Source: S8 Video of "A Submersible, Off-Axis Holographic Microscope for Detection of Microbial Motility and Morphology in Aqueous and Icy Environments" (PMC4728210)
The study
The authors built a field digital holographic microscope and used it to image natural, unlabelled microorganisms in brine, ice and seawater from sea ice near Nuuk, Greenland, under different temperatures and nutrient additions.

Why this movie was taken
It is one of the laboratory tests of warming and nutrients. Sea-ice brine (probably from Malene Bay; the caption does not name the site) was brought to the laboratory and kept overnight at +4°C with half-strength 2216 marine broth, a rich medium, then recorded in a thin glass-windowed chamber. Single greyscale panel, no stain; images are reconstructed from holograms made with 405 nm laser light, generally at one focal plane and median-subtracted. Whether this is amplitude or phase is not stated. Laser speckle noise can resemble small cells, and objects may move by swimming, Brownian motion or passive drift of the sample. The camera can record up to 15 frames per second; this movie's frame interval and scale are not given.

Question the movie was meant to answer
After this treatment, are there objects in the brine that move, and if so, how do they move relative to the background and to one another?

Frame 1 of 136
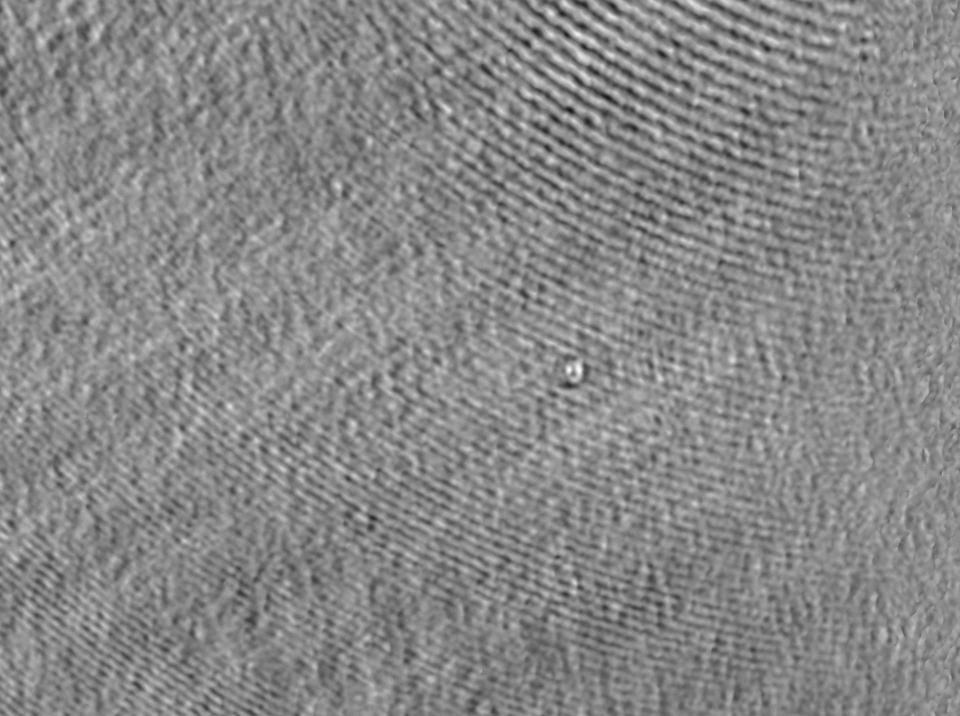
Sea-ice brine is the cold, salty liquid that fills channels between ice crystals, and it houses bacteria, microalgae such as diatoms, and small flagellated protists. In other work, cold-adapted bacteria from such brine swim even below 0°C by rotating flagella powered by ion gradients across their membranes, which lets them steer toward dissolved food. Swimming costs energy and cold brine is viscous, so cells short of food may stay still. Here the brine community spent a night at +4°C with peptides, amino acids and other organic nutrients from the broth. The test is whether these milder, richer conditions leave cells actively moving, which would show as paths that depart from any shared drift of the fluid and from one another.

At the start, one candidate organism stands out near the middle of the field: a compact body with a bright, possibly two-lobed interior and a partial dark rim, the contrast coming from how it alters the laser light. It could be a single cell, a dividing pair or a mineral or detrital grain, and without a scale its type cannot be named. Other cells may be present, but speckle and interference fringes could hide or mimic them. A single frame cannot yet show whether this body swims, jiggles or drifts.

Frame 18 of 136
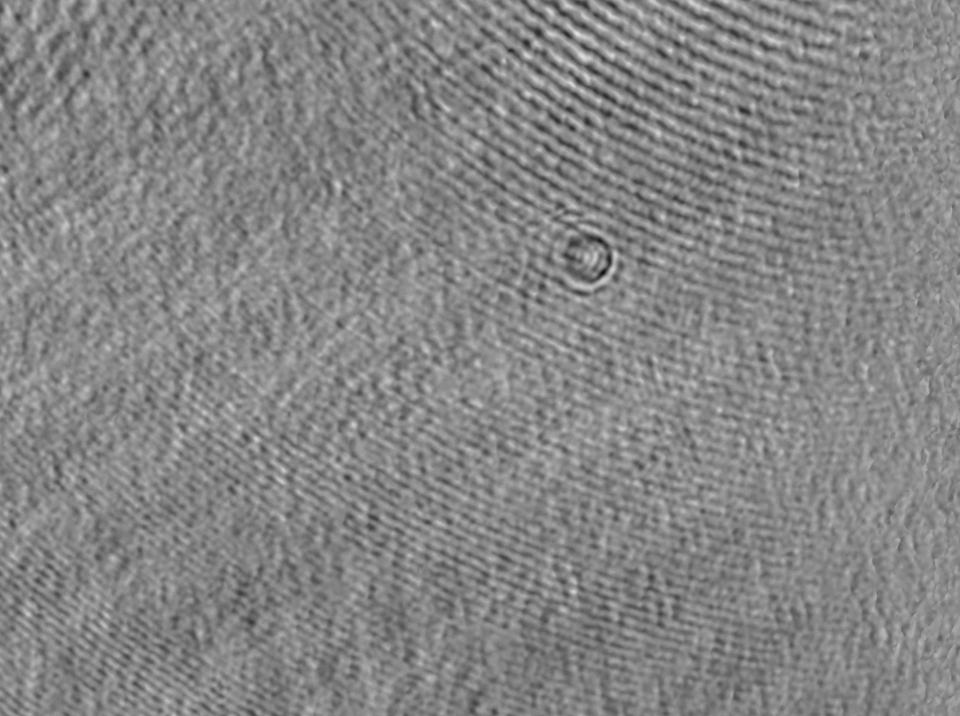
The body is travelling, and its path looks more like swimming than passive drift. It first covers about two of its own widths in a nearly straight line, slows, then veers sideways by roughly 40 degrees with another quick stretch. It then all but stops and turns back, about 155 degrees from its last heading, so a first reversal has begun. A steady current would not readily produce these changes in speed and heading, and Brownian motion rarely carries an object this large several body widths so directly. The likely source is a cell driven by one or more flagella, but none is visible. No second clear object reveals how the fluid itself moves, so swirling flow remains possible; the stationary fringes belong to the optics and cannot serve as a flow marker.

The cell also probably moves in depth, because diffraction rings widen around it as its bright centre fades: this is defocus, not growth. The earlier two-lobed look is therefore weak evidence for a dividing pair.

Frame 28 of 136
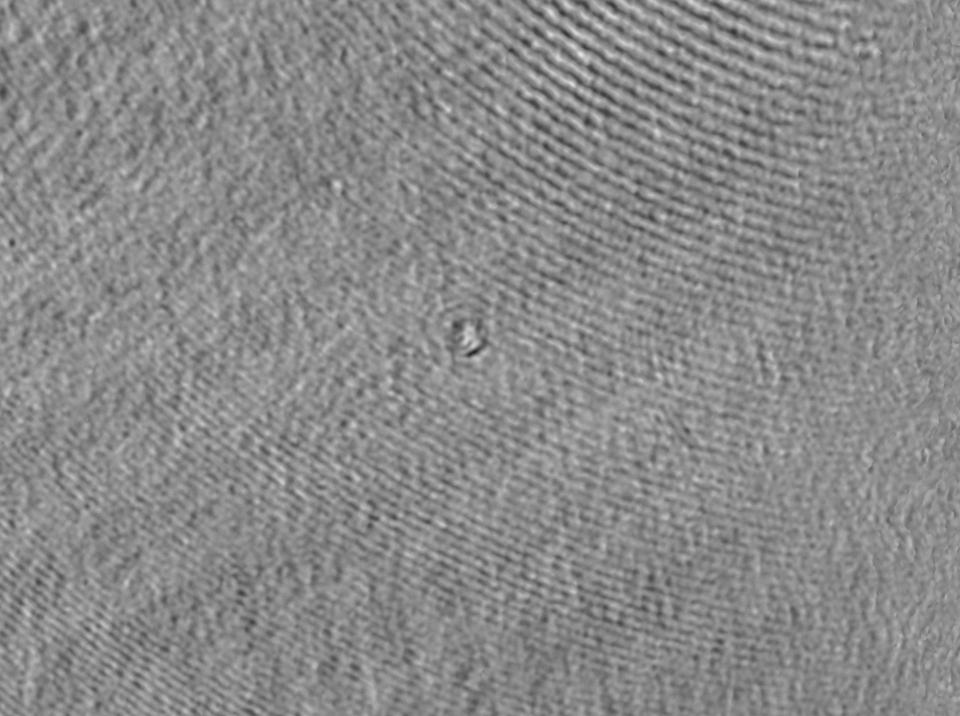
The cell has begun a longer, more persistent run, consistent with continuous flagellar propulsion. It starts slowly, swings to one side within the first few frames, then travels about three body widths on a nearly steady heading, fastest around the middle of the interval. At this size, viscous drag stops a swimmer almost at once when its thrust ends, so sustained travel needs either constantly working flagella or moving fluid. This stretch alone could be drift. The swimming interpretation rests on combining it with the earlier turns and pauses, and there is still no clear neighbour to show the flow.

The cell also changes depth again, probably back toward the focal plane: its broad rings shrink and its bright core returns, now compact and uneven. That unevenness may reflect an asymmetric or tilting body, but residual diffraction could produce it too. Alternating runs and turns would suit exploring brine for food, although no nutrient gradient is known here, so chemotaxis cannot be inferred.

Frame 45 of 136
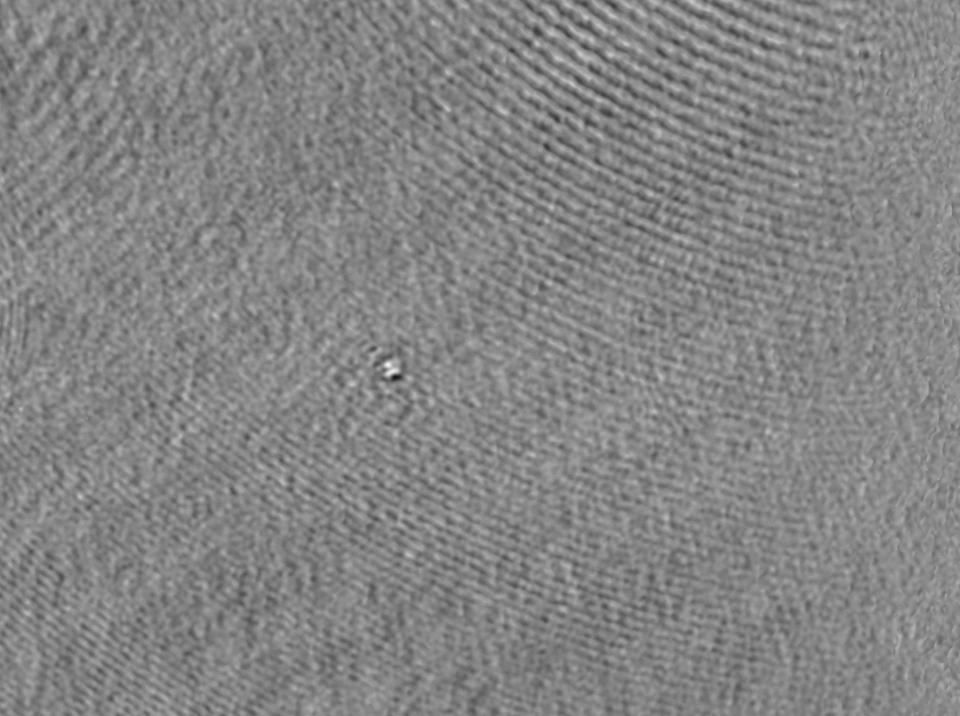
The cell advances in bursts, then reverses, which strengthens the case for swimming. It moves quickly, nearly stalls for a moment, surges again on a similar heading, then slows. By the current frame it has run back almost along its own path, covering about two body widths as fast as its outward bursts. Repeated video frames lengthen both pauses, but at the first the next new frame also shows no advance; at the turn the next new frame already shows the cell heading back. A steady current could not reverse it this way, although back-and-forth flow could, and no neighbouring cell is clear enough to exclude that. Thrust probably comes and goes.

Because drag stops a small swimmer at once, pausing or reversing a flagellum would change its motion just as abruptly. In other work, most marine bacteria carry a single flagellum and often back up through about 180 degrees (run-reverse; PMC12173485), whereas a flagellated protist can change its beat or turn. The frames do not resolve a flagellum or a leading end, so backing up and turning around remain equally possible. The brighter, tighter core suggests the cell stays near focus.

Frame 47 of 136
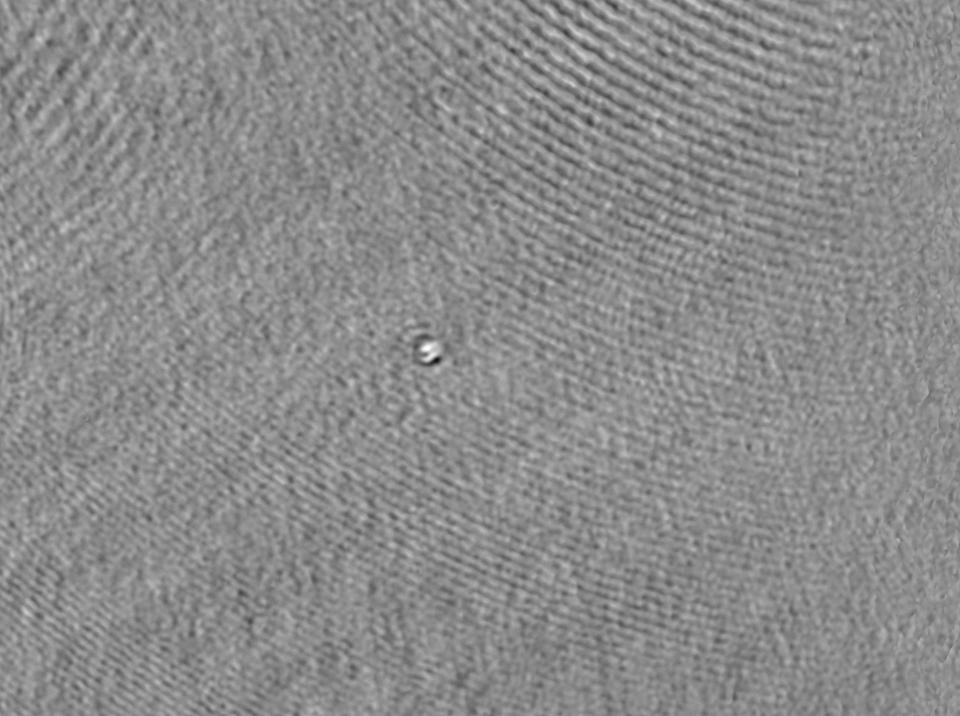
The cell is still under way, and this short stretch looks like steady thrust rather than another stall. It covers nearly one and a half of its own widths in two almost equal steps, with only a slight bend in its path. It is probably still on the return leg described in the last note, so the reversal seems to have begun a new run rather than being a brief recoil. On its own, so short a straight run could be drift; the swimming interpretation still depends on the earlier turns and stalls.

Meanwhile the cell's bright core changes from small and uneven to broader and two-lobed inside a dark rim, then to a notched patch. A small change in depth could do this. So could rolling of an asymmetric body: in other work, a rotating flagellum makes the cell body counter-rotate. These frames cannot separate the two, and the returning two-lobed look is still not evidence of division.

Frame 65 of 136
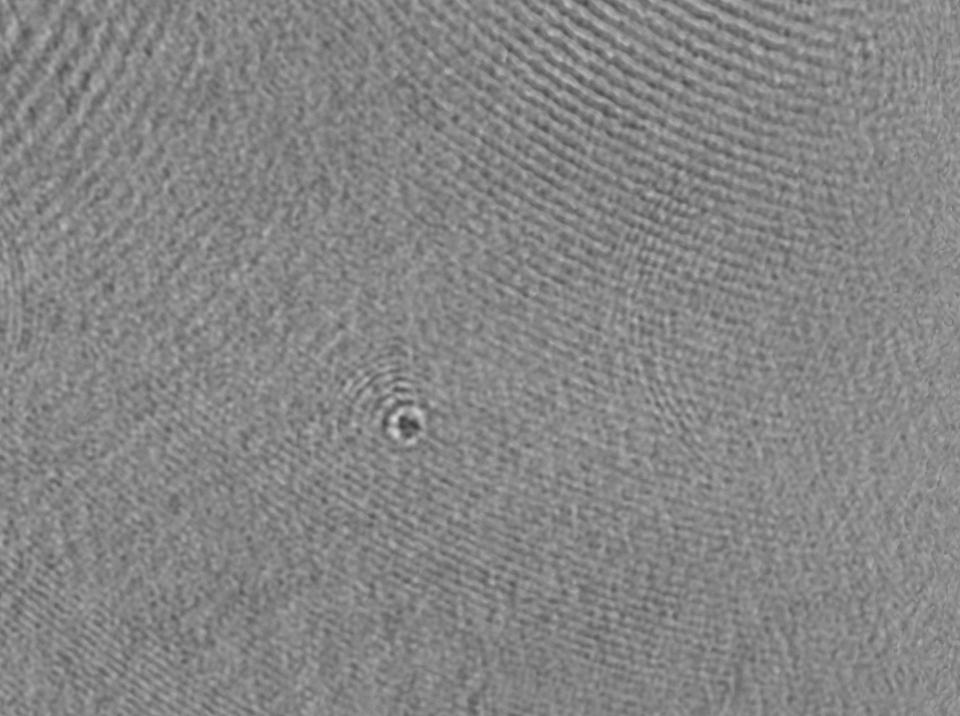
The cell's fast run ends and, after turning through about 130 degrees, it starts a slower one on a new heading, while also changing depth. It makes little headway at first, only about half its own width as it turns, then gains speed and covers roughly two widths before almost stalling again. Even at its quickest, it crosses the field more slowly than in the short run just before. Its thrust may have weakened, or more of the swimming may now be directed along the viewing axis. A turn this sharp with a lull suits a redirected or briefly reversed flagellum better than smooth flow.

Motion in depth has support: the bright core breaks up, then returns dark inside a bright rim as the rings widen. Such a contrast flip is expected when an object crosses the focal plane, so the cell has probably passed through focus and moved beyond it. Sinking or flow could contribute, but repeated stop-and-go still favours intermittent flagellar thrust.

Faint arcs farther off, including some at the field's edge, may come from other organisms out of focus, but they are too weak to show how the fluid moves.

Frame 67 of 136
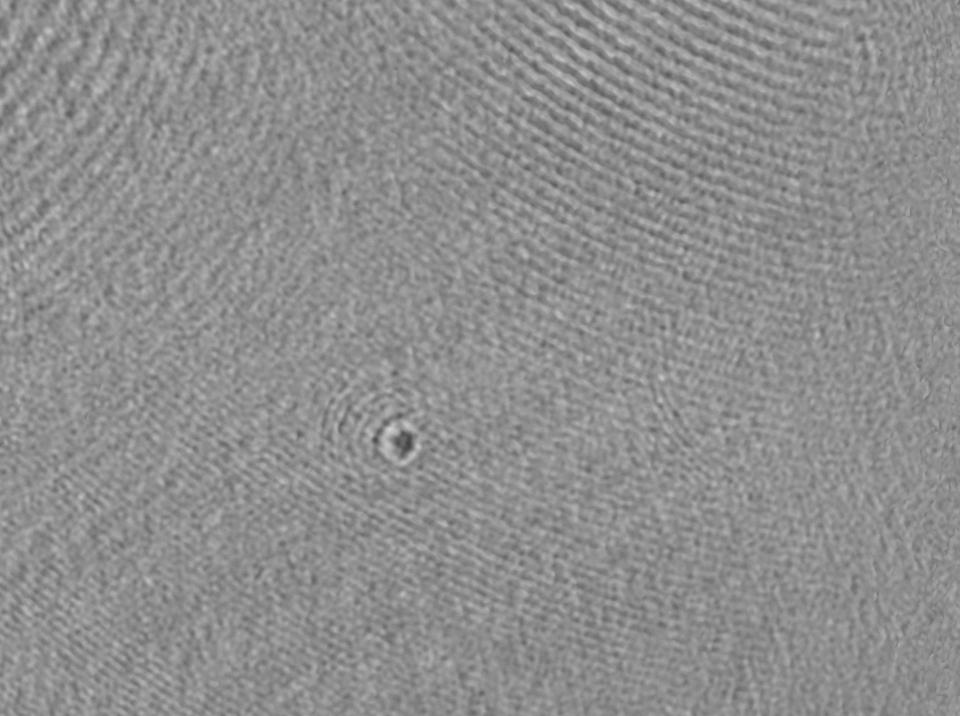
The cell is in a slow phase. It creeps just under half its own width on a nearly straight heading, in two small steps of which the second is about half the first. This continues the slow run of the last note, with no new burst or reversal. The flagellar thrust may be weak, or aimed partly along the viewing axis. Gentle drift would also suffice: a displacement this small is not in itself evidence of swimming, and that case still rests on the earlier turns and reversals.

The core stays dark inside a bright rim that becomes slightly broader and cleaner, so the cell has remained on the same side of focus and may have moved a little farther from it. That gives modest support to some motion in depth, whether by swimming or sinking.

The faint arcs at the field's edge persist, so nothing suggests that an out-of-focus organism has left; they are still too weak to tell an organism from changing interference.

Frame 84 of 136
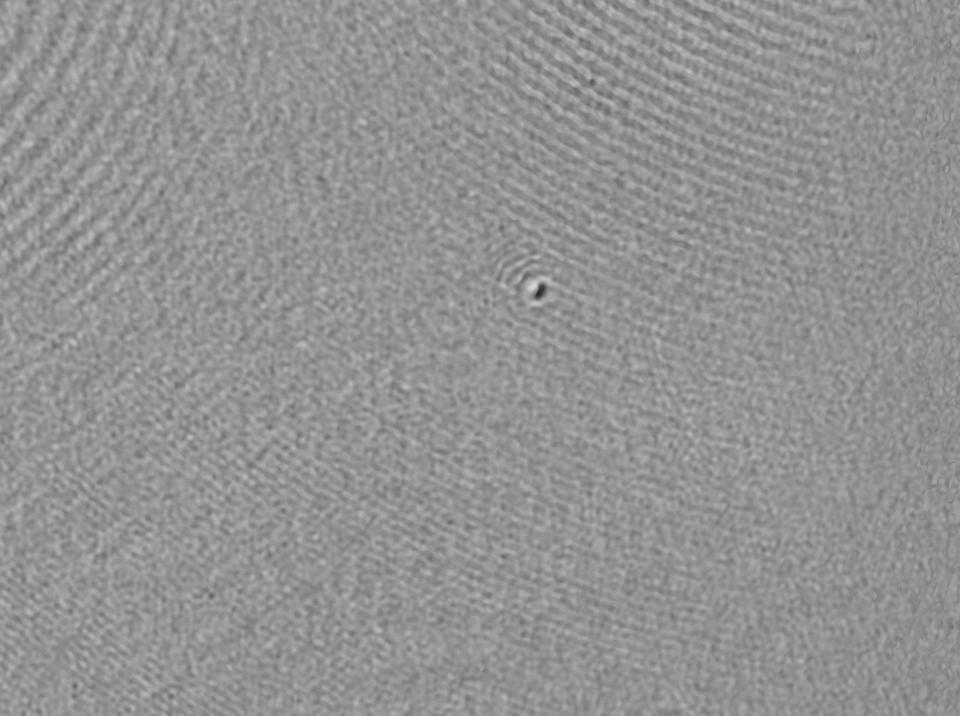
The cell reverses out of its slow phase: in the very next frame it heads back, and for several frames it retraces its incoming path to within a small fraction of its width. It then builds into a long, curving run, covering roughly five of its blurred widths in all. It accelerates gradually, slows briefly, then makes its fastest advance of the interval just before the current frame. After the turn-back its heading bends to the same side by roughly 70 degrees. Close retracing suits a flagellum that reverses its drive, though a protist could turn about; an off-axis flagellum or asymmetric beat could then curve the run. In other work, swimmers also curve near walls, but the cell's distance from the chamber windows is unknown. A slow eddy could bend a path too, but would not readily make a sharp reversal followed by acceleration.

The cell also comes back toward focus: its grey, broad core tightens into a small, dark, slightly elongated one as the rings shrink. It stays dark, so it probably has not recrossed the focal plane. Because the cell apparently moved away in depth and then returned, steady sinking alone no longer explains its vertical motion. The elongation may reflect body shape or tilt, but not securely.

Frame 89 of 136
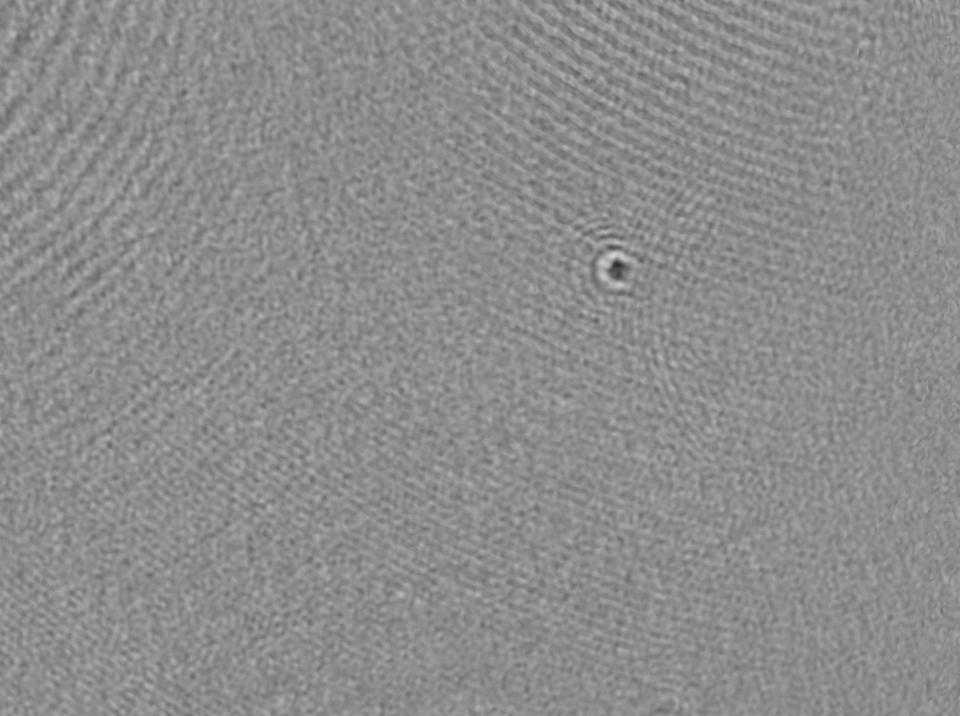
The cell keeps swimming, extending its curving run by about two of its ringed widths without stalling or reversing. The path flattens through roughly a third of a right angle, consistent with slightly asymmetric thrust. The pace is almost even, at roughly half a ringed width per new frame; the one apparent hesitation is a repeated video frame, so there is no sign that flagellar thrust dipped. Smooth drift could also carry it along this stretch.

The cell also leaves focus again: its small, elongated dark core becomes broader and rounder, and a bright rim nearly encloses it. The core stays dark, so it has probably moved back out on the same side of focus. Losing the elongation weakens it as a clue to body shape. Repeated out-and-back changes in depth suggest three-dimensional swimming, though vertical eddies remain possible.

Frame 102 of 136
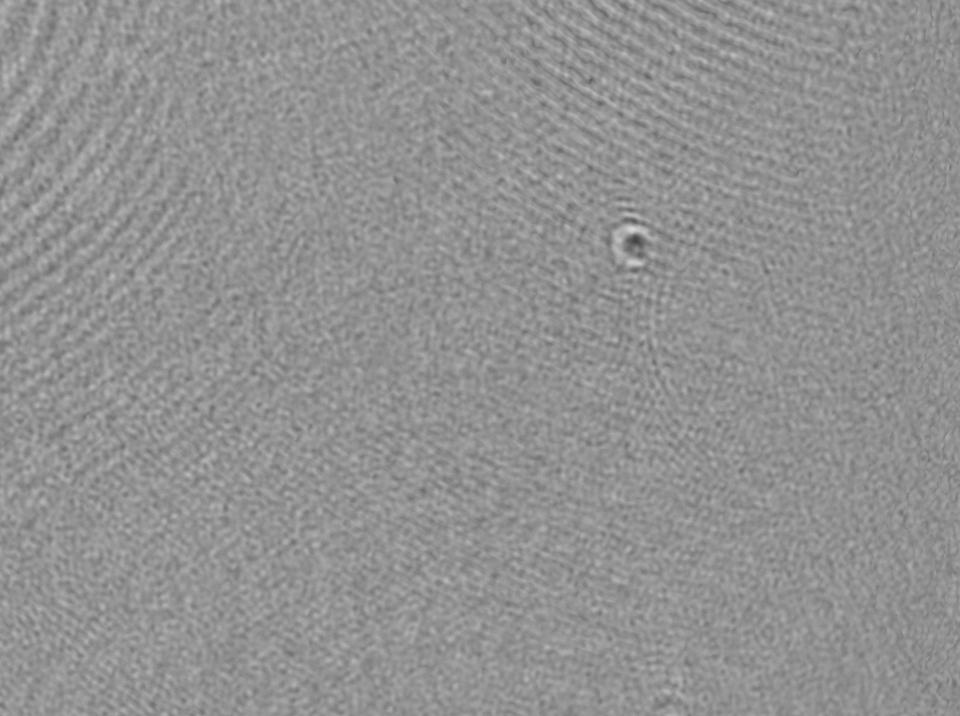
The cell reverses again, repeating the run-slow-return behaviour seen earlier. It covers about two of its ringed widths on a nearly straight heading, slowing until it almost stops, then heads back at least as fast as it came. Repeated video frames lengthen the stop, and the first return step is twice the usual length, so the pause may be shorter than it looks if frame timing is uneven. The return departs from the outward line by about 20 to 25 degrees, so it does not quite retrace its path. A flagellar motor that slows and reverses could do this, with some reorientation of the body; a protist turning sharply could too. The rim's brighter side does not switch with direction, so it is probably optical and cannot mark a leading end.

A faint ringed feature near the field's edge meanwhile creeps inward by only about a quarter of the cell's ringed width. If suspended in the same fluid, it argues against sloshing flow, but it could be at another depth. The cell's core stays dark, broadening before the turn and then briefly shrinking, so depth changes are modest and it probably remains on the same side of focus.

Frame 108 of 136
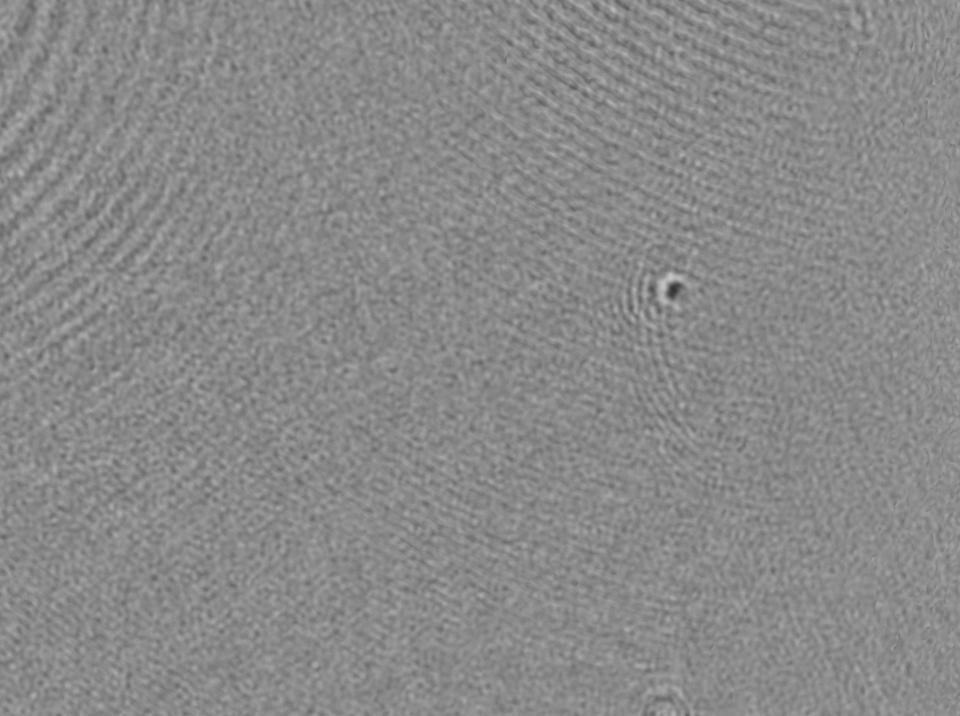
The cell's return run ends almost at once and it turns back yet again, through about 140 degrees, onto another short run. It barely moves during the turn, then surges for three frames and slows to about a quarter of its peak speed, covering roughly one and a half ringed widths in all. A repeated video frame exaggerates that slowing, but the last new frame still shows a short step. Its heading swings to one side by about 30 degrees as it goes. Two sharp turn-backs so close together would be hard for steady drift to produce, and suit a flagellum that reverses its drive with some reorientation of the body. Because drag leaves no coasting, the fading speed probably follows weakening thrust, or thrust turning partly into depth.

Meanwhile the ringed feature near the field's edge becomes clearer but barely moves. If freely suspended, it weakens the case for bulk flow carrying the cell, though its depth is unknown and local eddies remain possible.

The cell's core shrinks, darkens and looks elongated again as its rim tightens, so it has probably moved back toward focus without crossing it. The elongation's return near focus modestly favours a non-spherical or tilted body.

